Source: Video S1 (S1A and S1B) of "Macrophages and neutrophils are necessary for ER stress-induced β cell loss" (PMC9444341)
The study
The authors overfeed zebrafish larvae for three days (8 h daily in egg yolk emulsion) and film the principal islet live in anaesthetised larvae. They compare control fish with zMIR fish, whose skeletal muscle expresses dominant-negative Igf1r and is insulin resistant.

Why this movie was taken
To compare neutrophil behaviour around the islet in control and zMIR fish, 66-67 h after the first overfeeding began (larvae about 9 days old). Green: macrophages (mpeg1:EGFP) and, where labelled, myofibers, as the zMIR transgene carries EGFP. Red: β-cell nuclei (ins:H2B-mCherry, the cluster) and neutrophils (LyzC-driven red protein, labelled as moving). Confocal, stated as one stack per 30 s; the clock reads 0:00:00 in the first frame and 1:04:38 in the last. Scale bar 50 µm. The clips appear to run one after the other: first without labelled myofibers (probably control), then with them (probably zMIR); this order is inferred from the labels, and the clock probably restarts.

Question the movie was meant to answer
How do neutrophils move relative to the islet in control and zMIR fish, and does this differ between them?

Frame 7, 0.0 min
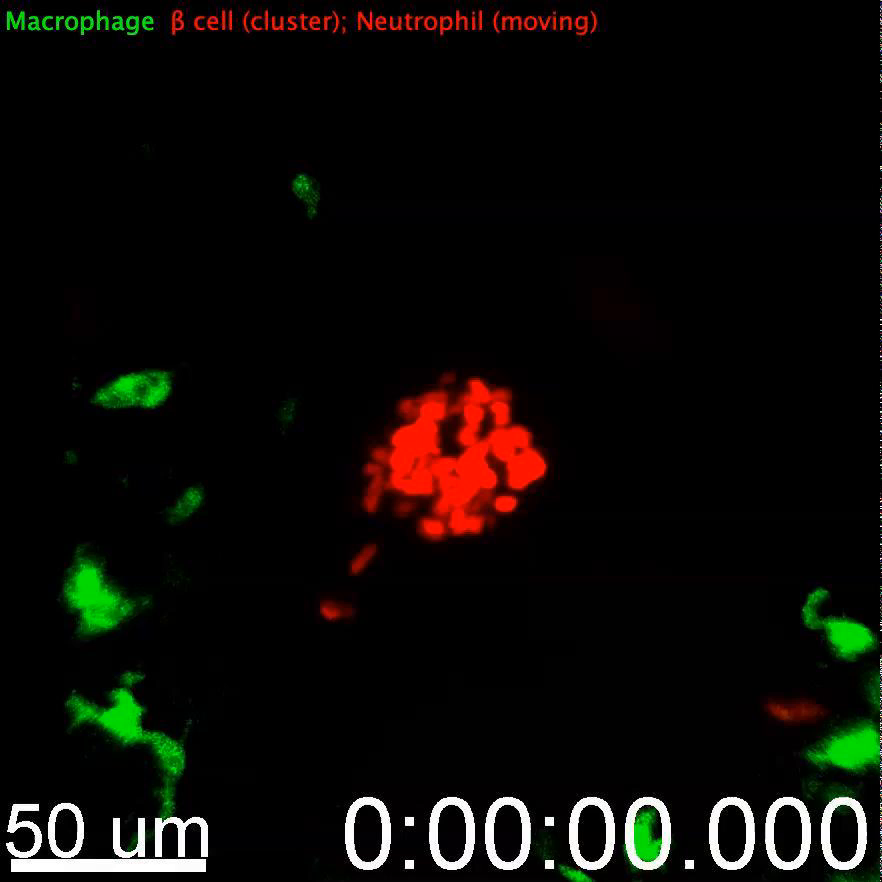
The principal islet of a living larva holds the insulin-secreting β cells, and innate immune cells patrol the tissue around it. β cells sense nutrients and release insulin, which drives glucose into tissues such as muscle. Overfeeding raises demand for insulin, and insulin-resistant muscle, as in zMIR fish, should raise it further. The experiment asks whether that stress changes how neutrophils, fast amoeboid cells that follow chemical cues, visit the islet. In other tissues, neutrophils that stay at a site suggest sustained inflammatory signalling, whereas brief passes suggest surveillance.

The opening title card names this as the control fish, and no myofibers are labelled. H2B-mCherry marks the β-cell nuclei, packed into a compact islet about 45-50 µm across; the dark gaps probably hold β-cell cytoplasm, other endocrine cells or vessels. Two dimmer cells lie roughly 10-30 µm outside the islet and a third is about 80 µm away among macrophages. They are probably neutrophils, but neutrophils and β-cell nuclei share a channel, so only movement can confirm this, and a neutrophil inside the islet could be hidden. The bright macrophages, some with branched or long processes, sit well out in the surrounding tissue; only one faint mpeg1-positive object lies closer, and none clearly touches the islet.

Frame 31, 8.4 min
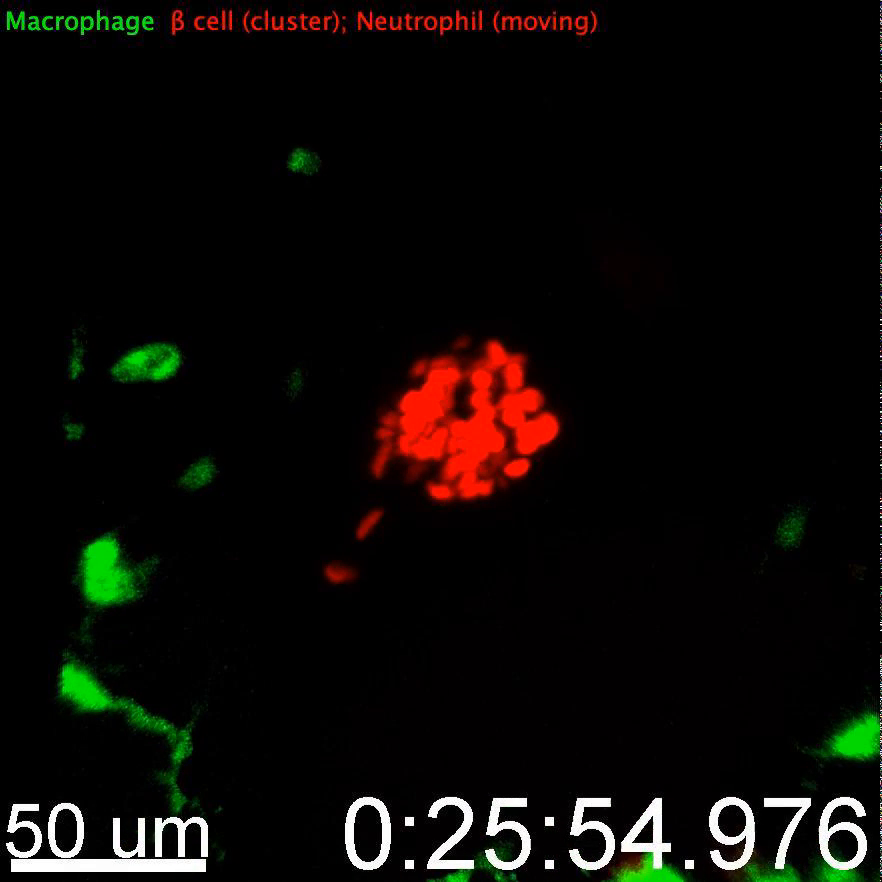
Neutrophils in the control fish scout the tissue around the islet and turn away without reaching it. The cell among the distant macrophages crawls off at about 16 µm/min and leaves within 4 min. Another, first seen about 100 µm from the islet at 10 min on the clock, passes over a branched macrophage and advances at 12-20 µm/min to about 50 µm from the islet at 13 min. It slows to about 4 µm/min, turns, and goes back past the macrophage at up to 22 µm/min, about 98 µm away by 17 min. A neutrophil drawn by a strong islet cue should have kept coming, so the turn fits wandering search.

Fainter neutrophil-like cells also follow one curved route around the islet, at 2-4 min and again at 17-20 min. Each passes within about 20 µm of the β cells at roughly 16-25 µm/min without stopping. Using the same route twice suggests a tissue plane or a vessel.

The two dim cells beside the islet keep their shape and spacing as tissue drift carries them along with it, so they are more likely outlying β-cell nuclei than neutrophils.

Most macrophages hold position while some reshape their processes; one distant cell draws in its hooked process, elongates and fades, perhaps leaving focus. None visibly contacts the islet.

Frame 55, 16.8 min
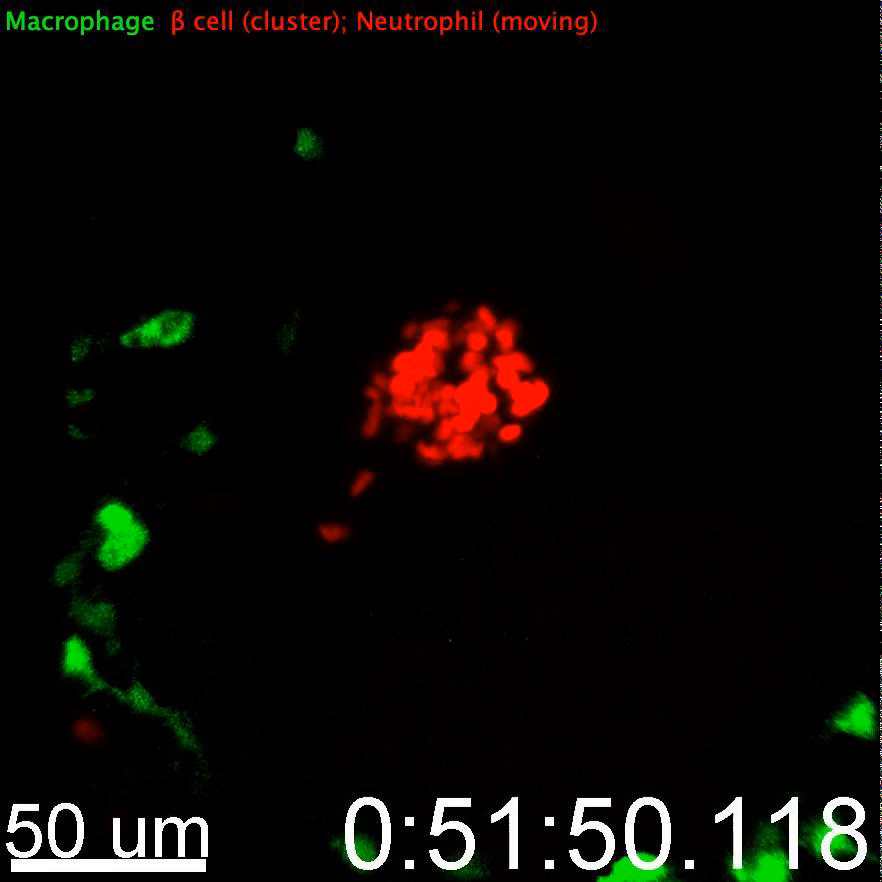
Neutrophils keep passing through, and one now comes almost to the β cells without staying. At 45 min on the clock an elongated cell lies only about 6-8 µm from the islet edge; it is absent a minute before and a minute after. Two nearby nuclei hold still meanwhile, so this is a moving cell and not a β-cell nucleus. A visit shorter than about two minutes fits fast crawling or passage in a vessel beside the islet, and gives no sign of retention there.

Other single neutrophil-like cells appear near the branched macrophage (29-32 min), about 50 µm from the islet edge (35 min), about 36 µm from it (36 min), and among the distant macrophages (52 min). Most last one or two stacks. With stacks about a minute apart in this clip, the quickest passes could be missed.

The two cells beside the islet still move only with the drifting tissue, supporting their identity as outlying β-cell nuclei.

Macrophages are slower and more persistent. One large cell withdraws its protrusions and becomes compact by 47 min, while a faint one elongates and crawls away from the islet, covering roughly 15 µm in 13 min before leaving view.

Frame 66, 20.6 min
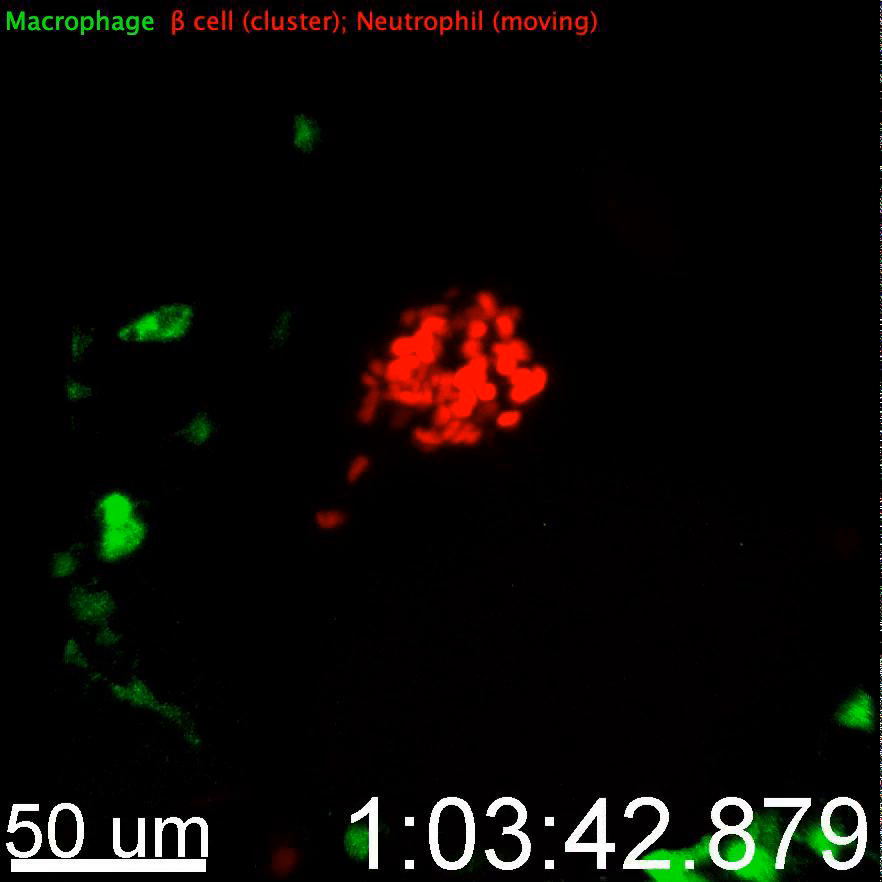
Neutrophils are still only passing through, so after about an hour the control fish shows no build-up at the islet. The cell among the distant macrophages is gone by 54 min, and another crosses that area in a single stack at 57 min. A brighter one appears at 59 min, roughly 50-55 µm from the islet edge, in a spot that was empty a minute earlier and is empty again a minute later. A similar cell lies more than 100 µm away at 63-64 min, holding nearly still between those two stacks. Linking these last two would require over 20 µm/min, fast for crawling, so they may well be different cells. Such short stays fit crawling through the imaged depth or transport in vessels, and suggest no strong retention signal from the β cells.

The islet and its two outlying nuclei drift together by only about 3 µm.

Macrophages mostly stay put. The small one about 45 µm from the islet reshapes its protrusions without advancing, while the long-processed cell's body fades after 59 min, either retracting or leaving focus.

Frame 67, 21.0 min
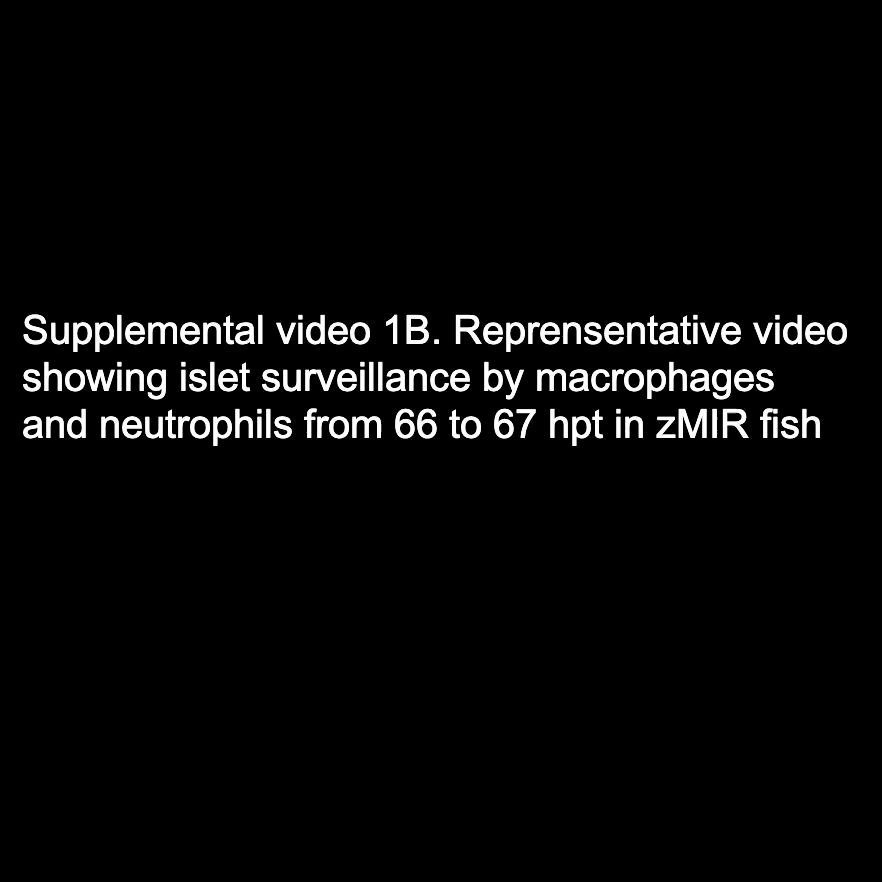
No cells are shown here: a title card ends the first fish, which the opening card named as control, and introduces the zMIR fish, filmed over the same period, 66-67 h after treatment began. The control ended with no neutrophils gathered at the islet. The card's word "surveillance" is the authors' interpretation.

In zMIR muscle, dominant-negative Igf1r probably pairs with normal insulin and IGF-1 receptors and blocks their signalling, as a similar receptor does in mice. Muscle should then take up less glucose, so overfeeding should press the β cells harder for insulin. If stressed β cells or nearby macrophages release attractants, neutrophils should come closer, stay longer or return more often; if not, they should pass by as before. With one fish per condition, any difference can illustrate an effect but cannot establish it, and EGFP-labelled myofibers may hide macrophages.

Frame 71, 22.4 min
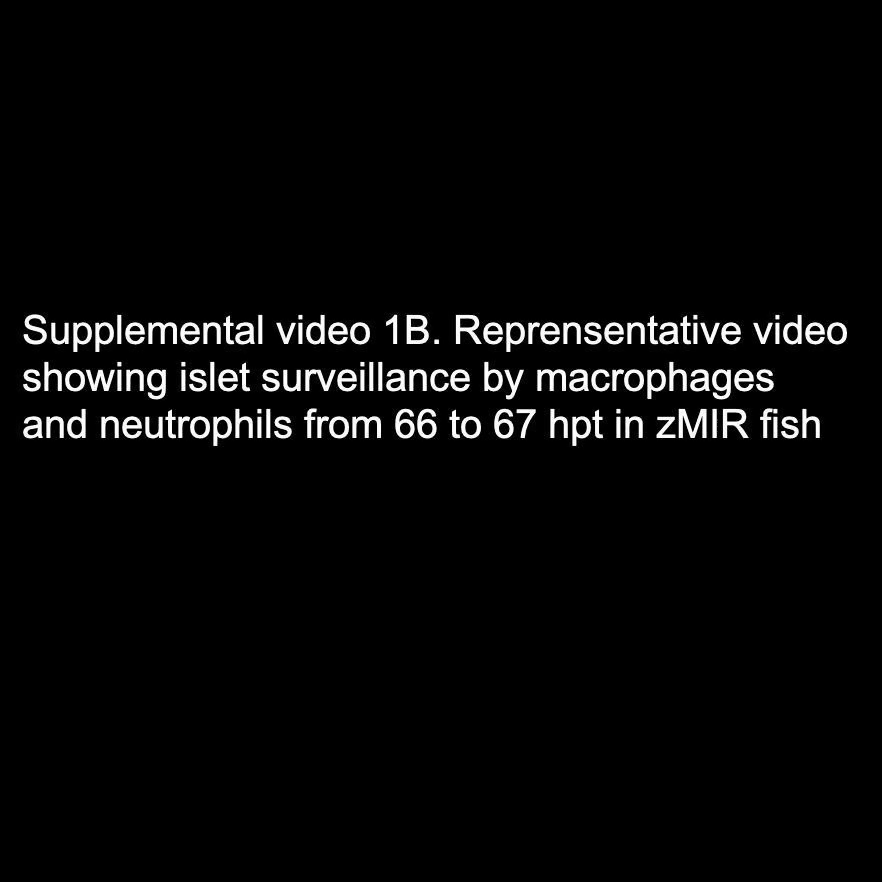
No cells of either fish are visible over this interval, because the title card for the zMIR fish stays up, so it adds nothing about how neutrophils or macrophages behave. The label time that passes here is not time in the larva's life: both fish were filmed over the same 66-67 h window, so the zMIR islet should be read as a parallel case and not as a later stage of the control islet.

The comparison therefore still rests on the control, where neutrophil-like cells came and went, one briefly within about 6-8 µm of the islet, and none settled at the β cells. Whether insulin-resistant muscle changes that remains open until the zMIR islet appears.

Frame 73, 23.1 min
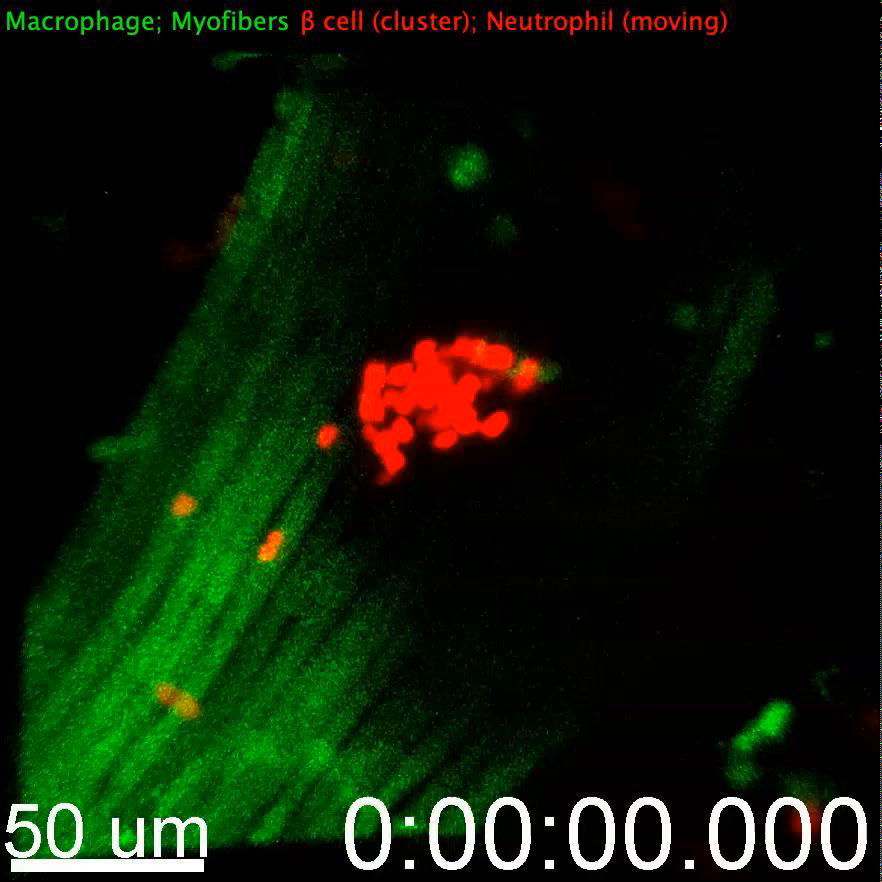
The tissue around this zMIR islet may already hold more neutrophils at once than the control's, where one or two were usually in view, though one time point cannot show recruitment. The clock has restarted, and EGFP in the striped myofibers beside the islet marks this as the insulin-resistant animal. The β-cell nuclei again form a cluster, about 40-50 µm across, so there is no obvious gross loss of β cells.

Four compact candidate neutrophils lie on the muscle side, roughly 10, 35, 50 and 80 µm from the islet edge; some are elongated or two-lobed, and another sits far away among macrophages. The nearest could be an outlying β-cell nucleus, like those in the control, so movement must decide. A dimmer, branched cell at the muscle's outer border, about 50 µm from the islet, carries weak signal in both channels and could be a neutrophil or a macrophage. Overlap with muscle need not mean the cells are inside it, as depth may be flattened.

A small mpeg1-positive cell overlaps the islet's far edge, its EGFP outlining a few outer β-cell nuclei, possibly in contact. Other macrophages are rounded or elongated farther out; EGFP-labelled muscle could hide more.

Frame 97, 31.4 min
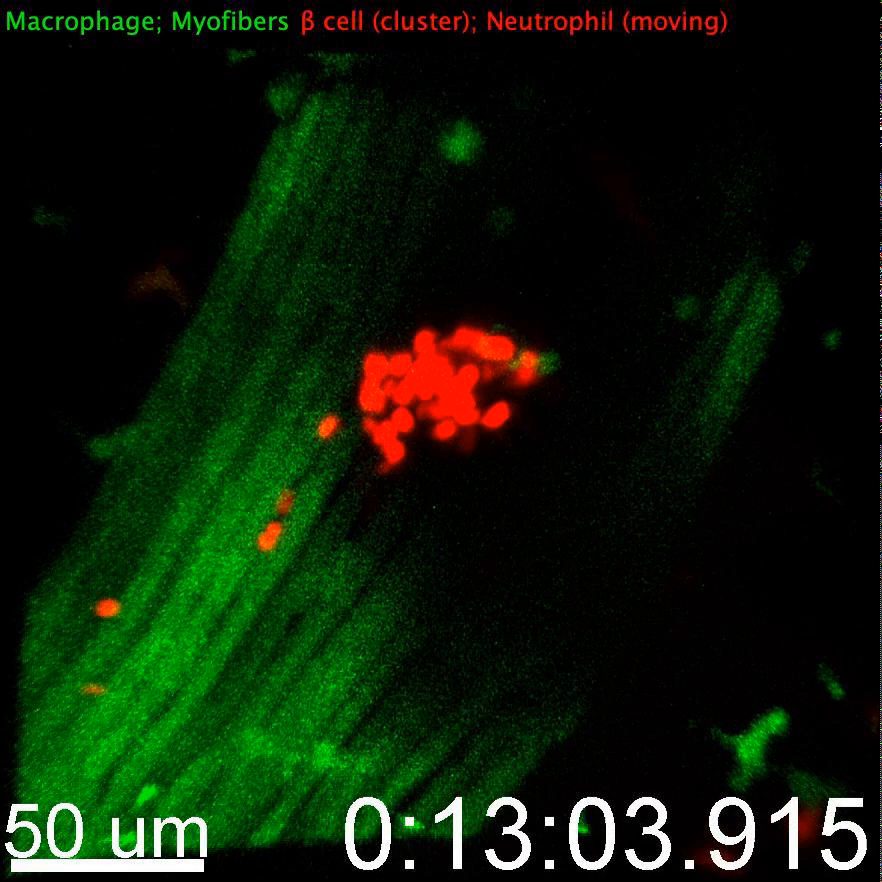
Neutrophil-like cells stream past the zMIR β cells, often right at the islet's edge, but each is gone within a stack or two. Thin streaks about 15-20 µm long recur along nearly the same line beside the islet, on the side away from the muscle, at 2, 4, 5 and 7 min on the clock, within about 8-16 µm of it. Rounder cells appear against another islet edge at 1-2, 3 and 5 min. Repeated use of fixed routes, and stretching within one scan, suggest cells carried in blood vessels rather than one crawling cell; zebrafish islets are richly vascularised by three days (PMC6401103). Proximity may then reflect vessel layout more than attraction.

Over the muscle, other cells come and go, with three newly present at 13 min, one about 22 µm from the islet. This is frequent traffic, not retention.

The dim two-channel cell lingers at the muscle's outer border, about 45-57 µm from the islet, changing shape as it crawls.

The two candidates about 10 and 35 µm away move only with tissue drift, so they are probably outlying β-cell nuclei. The islet-edge macrophage stays put, consistent with local residence, while a distant one extends branches.

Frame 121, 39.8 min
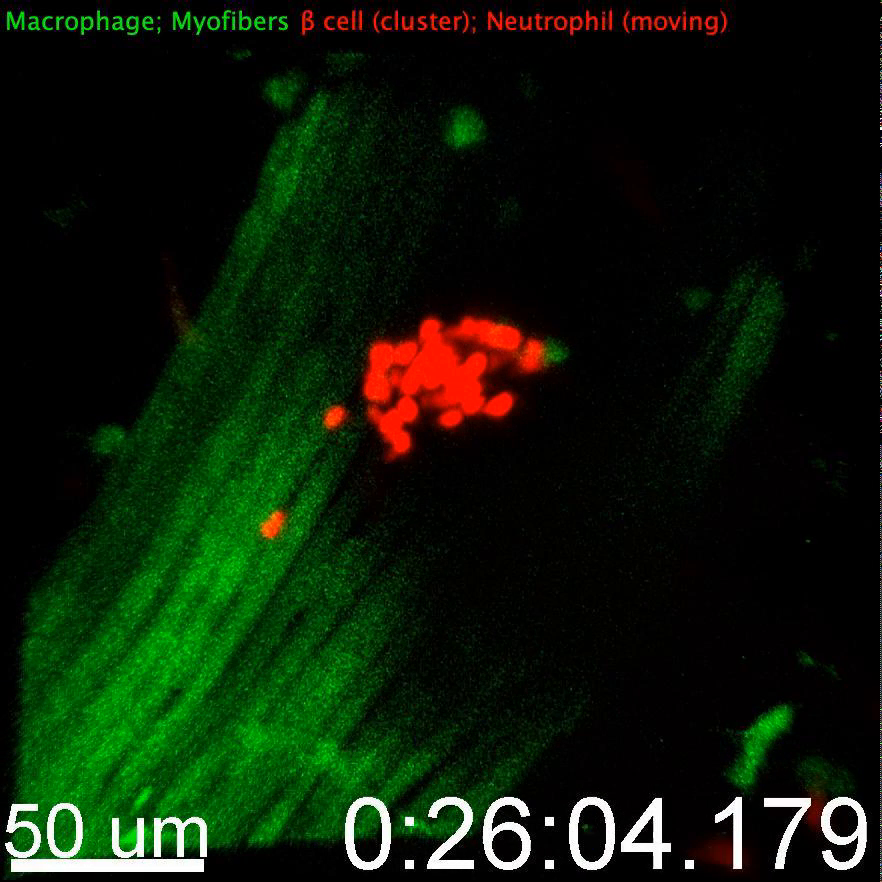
Neutrophil traffic around the zMIR islet continues at about the same rate: roughly 28 brief appearances over these 13 min, matching the previous 13, with still no cell settling at the β cells. The three over the muscle at 13 min on the clock are gone half a minute later, and new ones keep flashing up over the muscle, mostly 50-90 µm from the islet and usually for a single stack. The gaps between successive positions are too large and irregular to join into crawling paths. At 16 min a streak about 40 µm long runs along the islet's far edge while another cell lies against a different edge, and fainter streaks follow the same line at 14, 21 and 24 min. This again suggests cells swept through vessels that skirt the islet.

By contrast, the dim two-channel cell stays at the muscle's outer border, about 50 µm from the islet, and stretches a long, thin process along it at only 1-3 µm/min, as expected of a crawling tissue leukocyte.

The two outlying cells still shift only with the islet's drift, strengthening their identity as β-cell nuclei.

The islet-edge macrophage keeps its place, fitting residence there. The distant branched macrophage withdraws side processes and becomes rod-shaped, reshaping without approaching the β cells.

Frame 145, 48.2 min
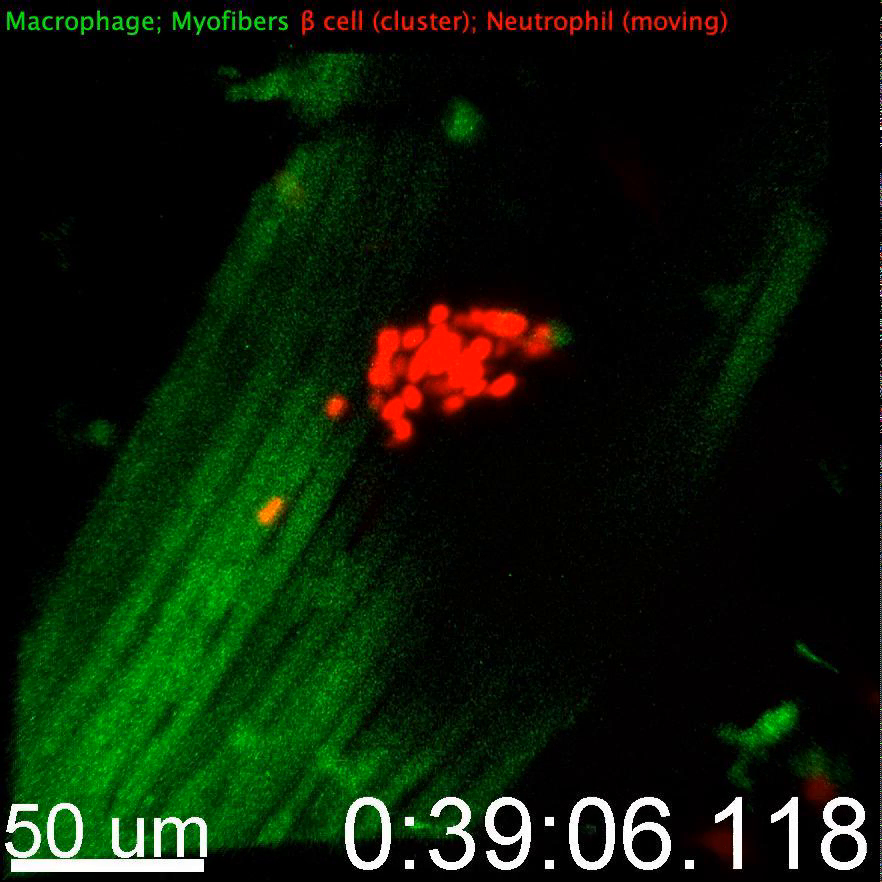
One slow cell in the zMIR fish patrols the outer border of the muscle without homing to the β cells, while the faster traffic declines. The dim two-channel cell pulls in its long process at 27-29 min on the clock, when it moves fastest, about 7-8 µm/min. By 39 min it has travelled roughly 55-60 µm in all, averaging 4-5 µm/min. It changes from elongated to compact, as amoeboid crawling predicts, then curves over the muscle's edge, staying about 43-55 µm from the islet. Its weak signal in both channels, even outside the muscle, leaves room for a macrophage with some LyzC expression.

Brief appearances of brighter neutrophil-like cells fall to about half of the preceding 13 min. They include one against the islet's edge at 28 min and another about 27 µm away at 30 min, each gone by the next stack. None is retained at the islet.

The two outlying nuclei and the islet-edge macrophage still move with the islet. The distant rod-shaped macrophage regrows side processes without advancing. EGFP signal spreading near the muscle's upper end from 37 min could be a spreading macrophage or a myofiber shifting into view.

